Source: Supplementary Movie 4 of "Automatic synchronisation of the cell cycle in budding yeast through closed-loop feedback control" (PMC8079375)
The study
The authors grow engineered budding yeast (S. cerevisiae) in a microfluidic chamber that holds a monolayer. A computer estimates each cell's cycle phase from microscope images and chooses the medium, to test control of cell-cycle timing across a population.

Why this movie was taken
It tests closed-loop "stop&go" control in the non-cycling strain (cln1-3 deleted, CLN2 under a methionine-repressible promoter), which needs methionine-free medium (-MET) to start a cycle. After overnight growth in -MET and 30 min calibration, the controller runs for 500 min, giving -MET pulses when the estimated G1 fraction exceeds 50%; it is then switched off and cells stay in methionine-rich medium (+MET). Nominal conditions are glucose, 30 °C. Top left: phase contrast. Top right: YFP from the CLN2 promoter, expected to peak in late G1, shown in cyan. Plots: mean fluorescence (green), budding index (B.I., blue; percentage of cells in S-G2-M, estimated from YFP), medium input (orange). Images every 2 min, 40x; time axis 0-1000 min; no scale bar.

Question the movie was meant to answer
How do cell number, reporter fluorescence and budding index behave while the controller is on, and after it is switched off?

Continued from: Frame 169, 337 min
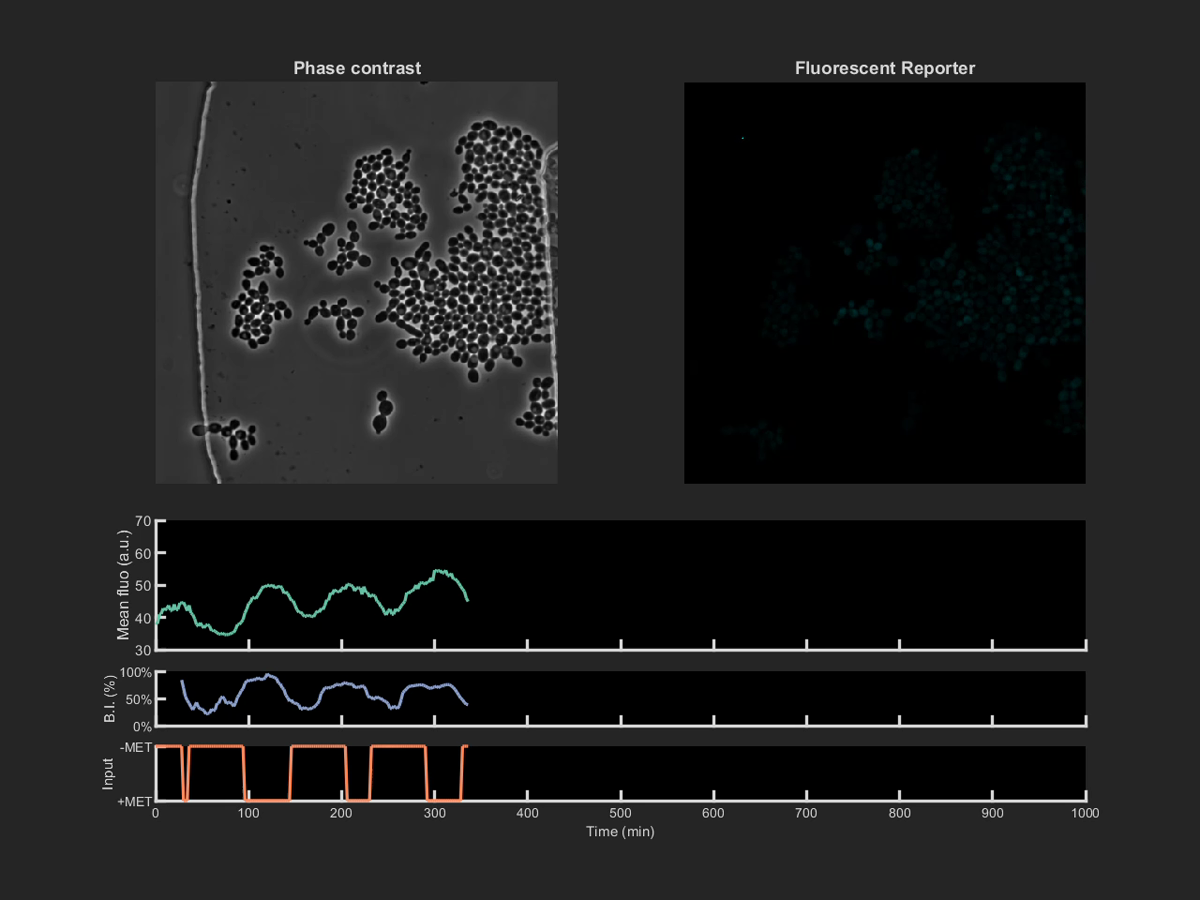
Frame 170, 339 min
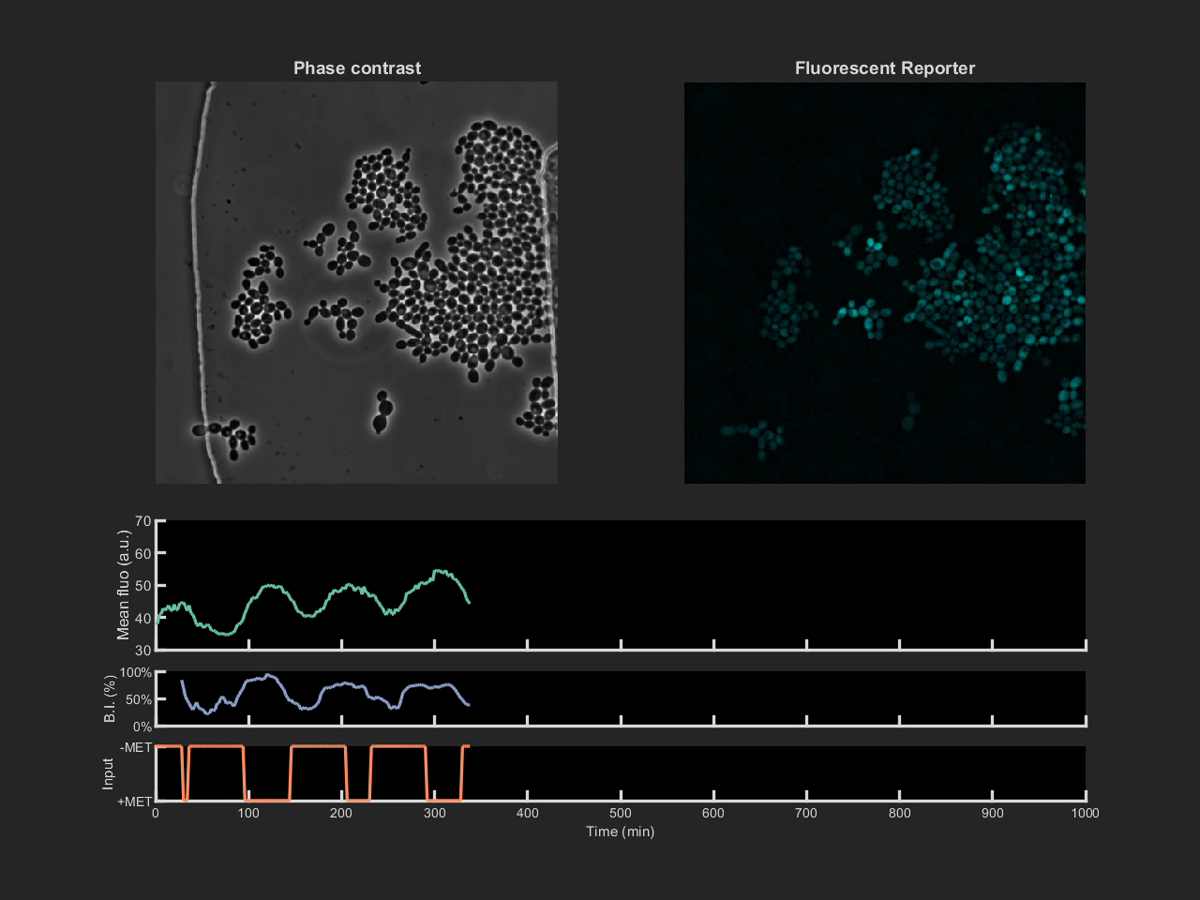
The cells have not visibly changed state in these 2 min. They are about 10 min into -MET, still finishing the third wave, with the same clusters and no clear new bud. YFP is visible again in every cell, with the same cells brightest, and the lone speck in cell-free space is gone. New synthesis could not do this so quickly, which supports the display-rescaling explanation for the dimming.

Mean YFP is still edging down, to about 44, and the budding index stays just under 40%, so reporter loss still outpaces synthesis. After the methionine removals at about 145 and 232 min, YFP turned up roughly 20 min later, probably the time needed to build up Cln2, activate SBF and mature YFP. A similar lag would put the next upturn near 350 min.

Several cells in the two small central groups remain much brighter than the cluster nearest the far wall, probably because they are at a different phase, while the isolated group stays dim.

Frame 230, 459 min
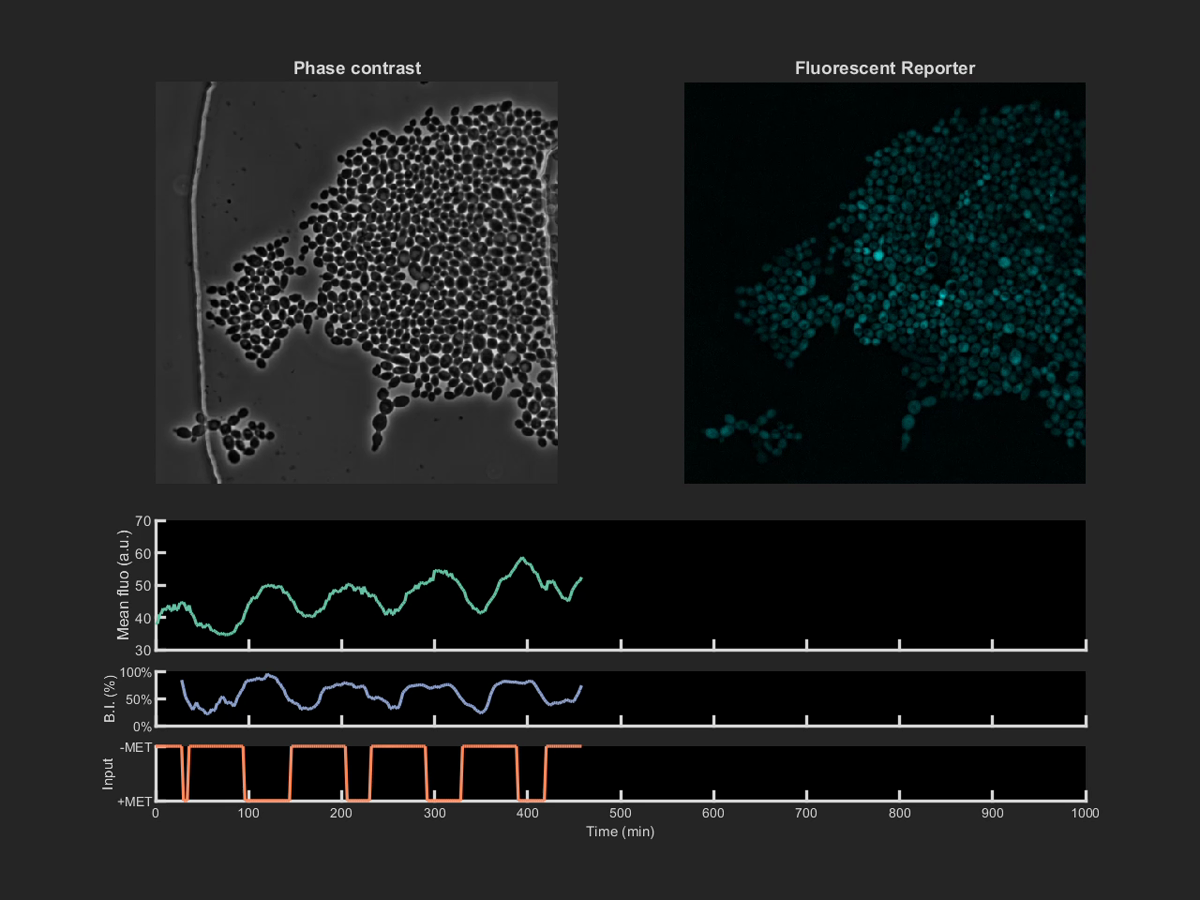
The population has completed a fourth largely shared wave and is entering a fifth. The expected YFP upturn came near 350 min, about 20 min after methionine was removed. The cluster near the far wall brightened with the main mass, and mean YFP rose from about 42 to 58 by 393 min, so Cln2 probably released SBF in many cells together. Methionine returned at about 390 min, yet clusters kept expanding and merged into one sheet, as expected if committed cells finish their cycles without new Cln2.

Since -MET resumed at about 420 min, YFP has bottomed near 45 and climbed to 52, with the budding index near 73%. That index dipped only to about 40%, against 25% before this wave, suggesting looser synchrony, although estimator error in the crowded sheet could contribute. A few enlarged cells within the sheet have probably grown through long G1 delays.

The isolated group rejoined the fourth wave: from about 359 min its pointed tip enlarged into a bud and a second cell budded, both buds growing long, and its YFP rose. After an idle spell through the second and third waves, its cells can evidently still pass Start, perhaps because the pulse finally caught them with enough Cln2 or size.

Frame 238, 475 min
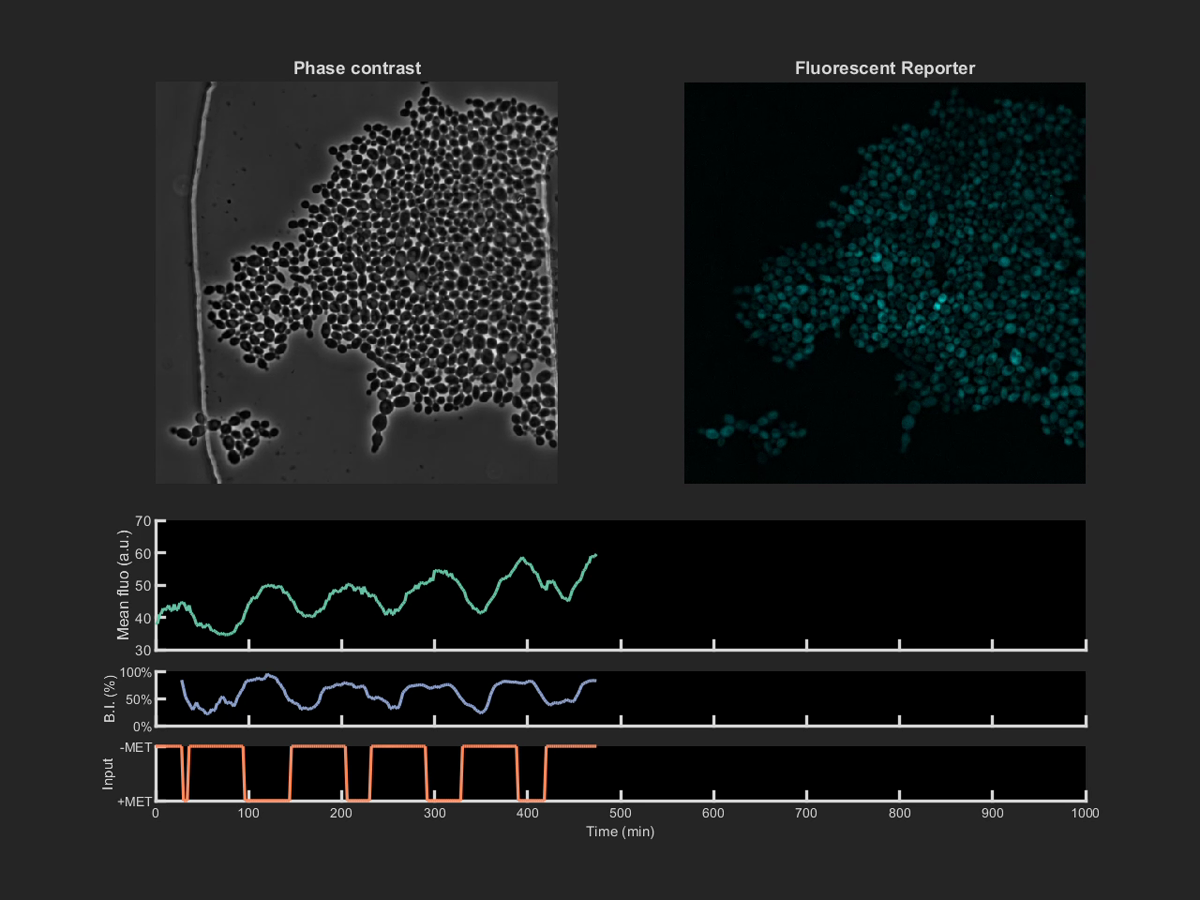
The fifth wave of cells is well into Start, and the reporter is still building up. Mean YFP has climbed from 52 to about 59, the highest so far, while the budding index rose from 73% and is levelling near 84%, its best since the first wave. This supports Cln2 freeing SBF in most cells and weakens my suspicion of lasting loss of synchrony, though the index still comes from YFP. Most of the sheet brightens together, while one of its brightest cells fades steadily, probably because it is out of step.

Methionine has been absent for about 55 min. Earlier main pulses each lasted about 60 min, so the controller probably uses a set pulse length. The creeping YFP peaks could reflect larger cells or light from crowded neighbours.

Budding and growth fill space as the cluster near the wall broadens its join to the sheet. The covered area rises smoothly, by roughly 6-7% in 16 min, and the free edge creeps outward at a steady pace. Growth of the packed cells, each pushing on the next, is enough to explain this.

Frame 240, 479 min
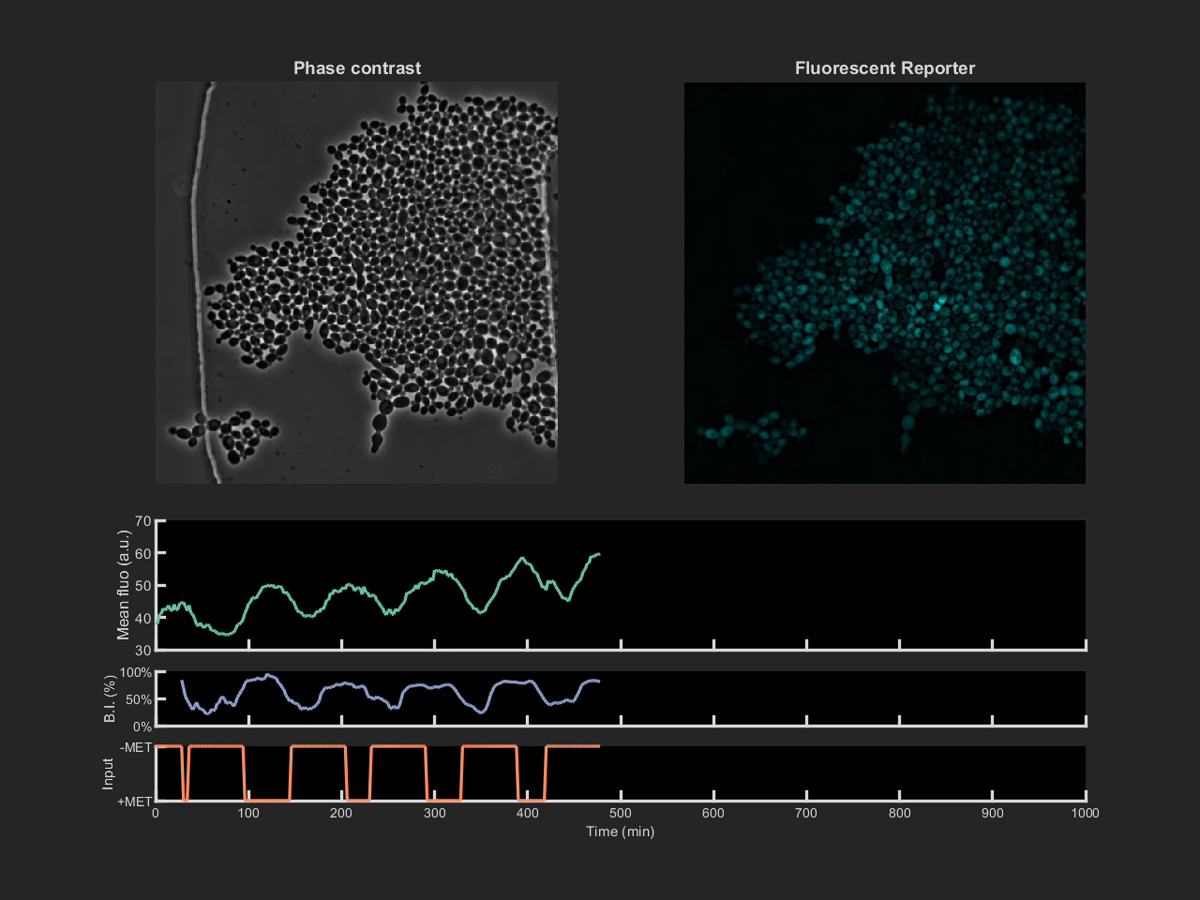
The fifth wave of cells is nearing its reporter peak. Mean YFP gains less than one unit, to nearly 60, after rising by about 7 in the preceding 16 min, and the budding index has levelled at about 83%. Most cells have probably already passed Start and switched SBF on, so few are left to join, and YFP loss is starting to offset new synthesis. No new bud or separation is clear in these 4 min.

The cells are still in -MET, now about 59 min into the pulse. If the pulse length is fixed near 60 min, methionine should return almost at once. Committed cells should then finish their cycles regardless.

One very bright cell in the sheet, near where the wall cluster joins it, was already fading and now loses about a quarter of its remaining signal, while the brightest pair nearby keeps its own. The gradual start fits dilution after SBF switched off, but this last step is too fast for that, so the cell has probably been pushed out of focus by its packed neighbours, or is lysing.

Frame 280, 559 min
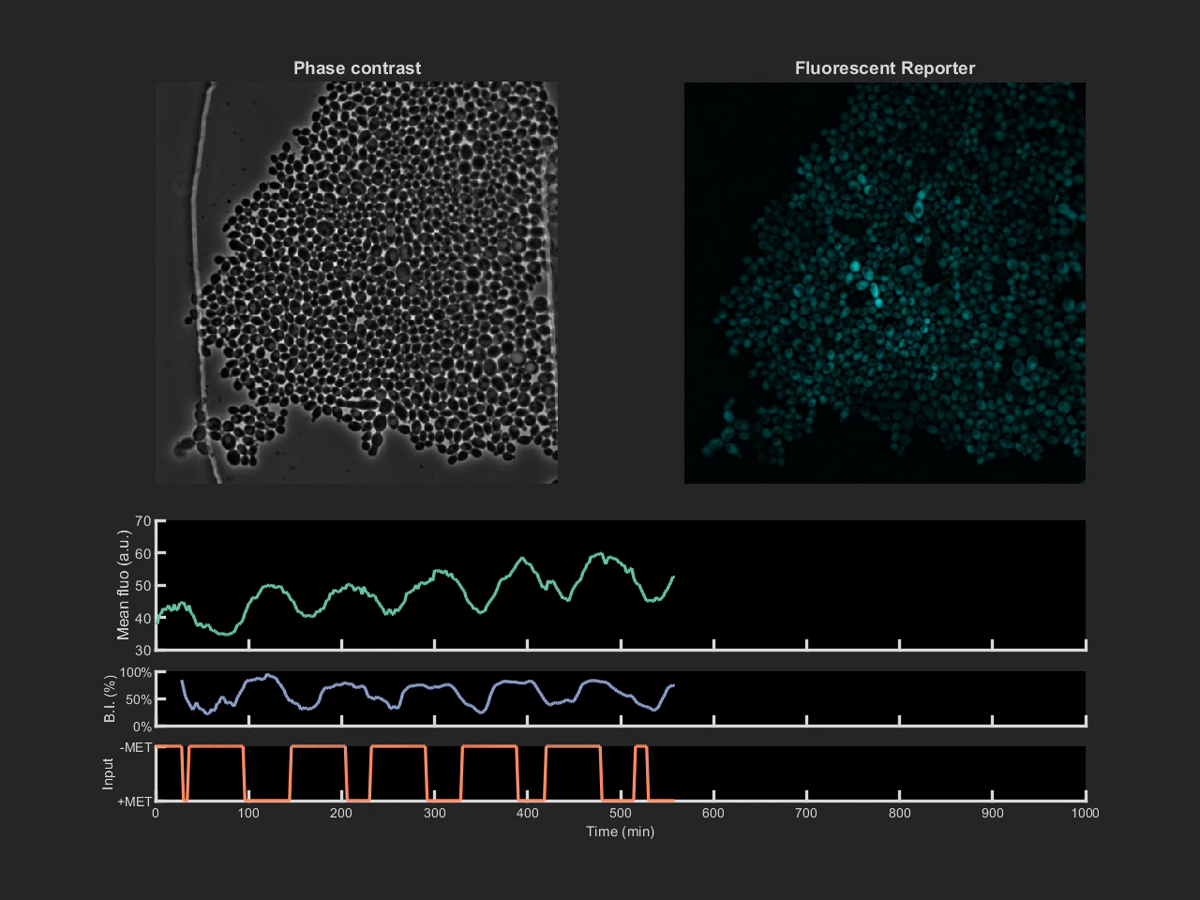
The population has finished its fifth wave and is launching a sixth, although the controller is now off and methionine is back for good. Methionine returned at about 480 min, ending another roughly 60-min pulse. Mean YFP then fell from 60 to 45 and the budding index to about 30% as SBF probably shut off and committed cells finished their cycles. The sheet meanwhile spread into the gap below, flowed around the isolated group and reached the small cluster at the chamber corner.

The last pulse, about 515-530 min, was cut short when control ended. Yet YFP turned up near 540 min and has reached 53, with the index near 75%. About 15 min of Cln2 synthesis was probably enough for many cells to commit, and once past Start they no longer need it. In earlier single-cell work on cells with the same cln1-3, MET3-CLN2 design, a 20-min methionine-free pulse sent every cell through Start and shorter pulses only a fraction; Cln2 itself lasts only 5-10 min (PMC2797597), so carry-over from the previous pulse is unlikely. Slow medium exchange could lengthen the effective pulse; the packed sheet hides most new buds.

A short chain of cells near the cluster junction brightened while its neighbours dimmed, so some cells remain out of step. A few large cells are pale and poor in YFP, probably because vacuole fills much of them or because they are ailing.

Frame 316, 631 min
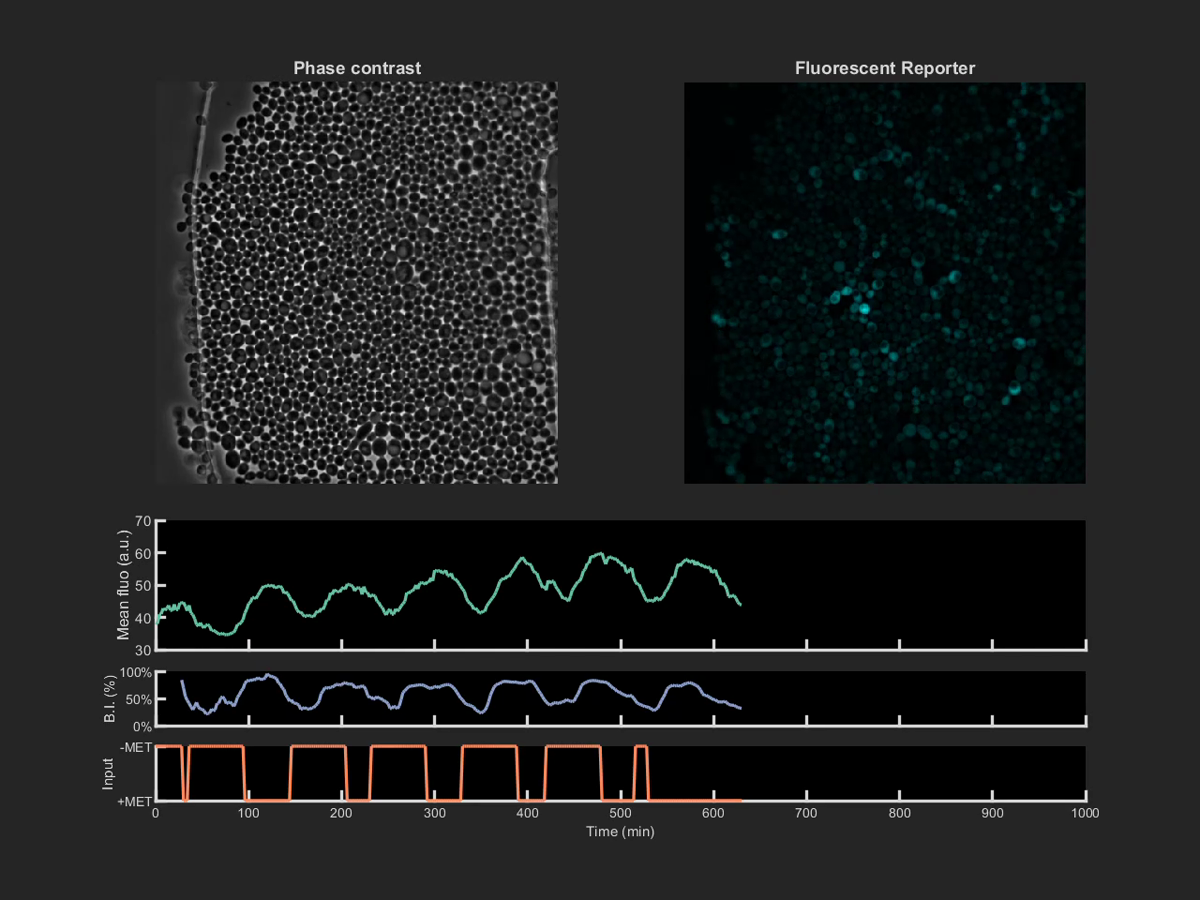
The population has finished its sixth wave, the last one started by the controller, and most cells are probably settling into G1 with no Cln2 supply. Mean YFP peaked near 58 at about 575 min and the budding index near 80%, almost matching the waves that followed 60-min pulses. This strengthens the case that about 15 min without methionine was enough for many cells to pass Start.

YFP then fell slowly to about 54 by 605 min and faster to 44, while the index dropped to about 33%, as expected once SBF shuts off and growth and degradation outpace synthesis. Committed cells kept filling the chamber: the sheet closed the gap below by about 595 min and spread along the far wall.

Many cells now look rounder and some are clearly enlarged, consistent with growth without Start. A few stay bright or have brightened, probably late starters or leaky escapers. Methionine has now lasted about 100 min, the longest yet, but YFP is only near earlier troughs, so lasting arrest is unproven.

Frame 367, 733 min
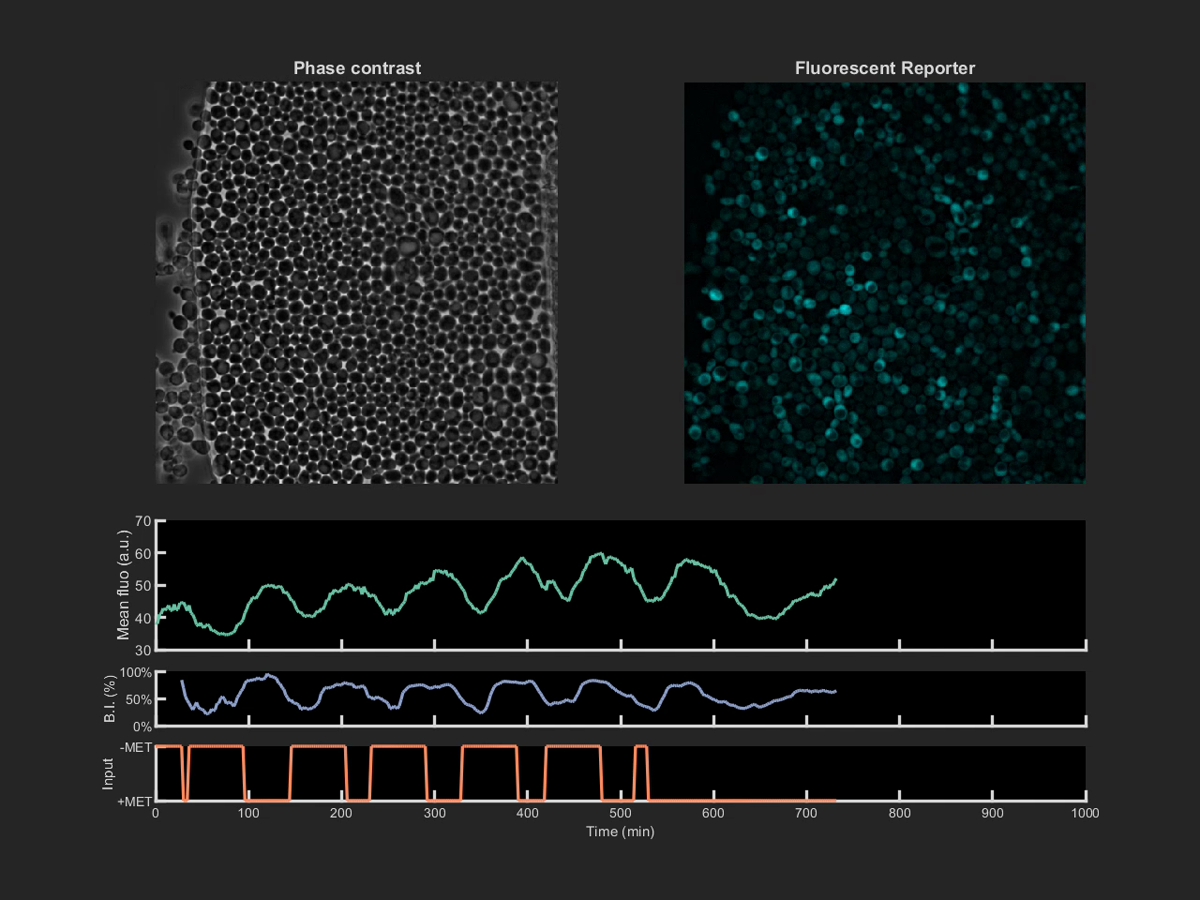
Most cells now appear held in G1, growing without dividing, after about 200 min in methionine. The monolayer coarsens as small cells become large, round and mostly free of clear buds: the typical cell outline has gained roughly half in area since 631 min, and fewer cells fit in the same space. Their growth probably pushes neighbours along and over the chamber edge, so fuller packing need not mean more divisions.

Mean YFP bottomed near 40 at about 650-665 min, below recent troughs, then climbed to 52 with no new -MET pulse. Many scattered cells brightened, more slowly and less uniformly than in earlier waves. Often YFP surrounds a dark interior, probably an enlarged vacuole. In other yeast work, growth dilutes Whi5 and Bck2 can activate CLN1 and CLN2 without Cln cyclins (PMC2797597), so oversized cells may slowly activate the promoter without completing Start. Leaky CLN2 could let some escape, and thicker cells would also raise the mean.

The budding index rose from about 33% to 65%, then flattened. That is also the level freely cycling, unsynchronised cells of this strain give in the study's constant -MET movie, so the index alone cannot separate arrest from asynchronous cycling. With so few visible buds and cells enlarging, the YFP-based estimator is probably miscounting arrested G1 cells as S-G2-M.

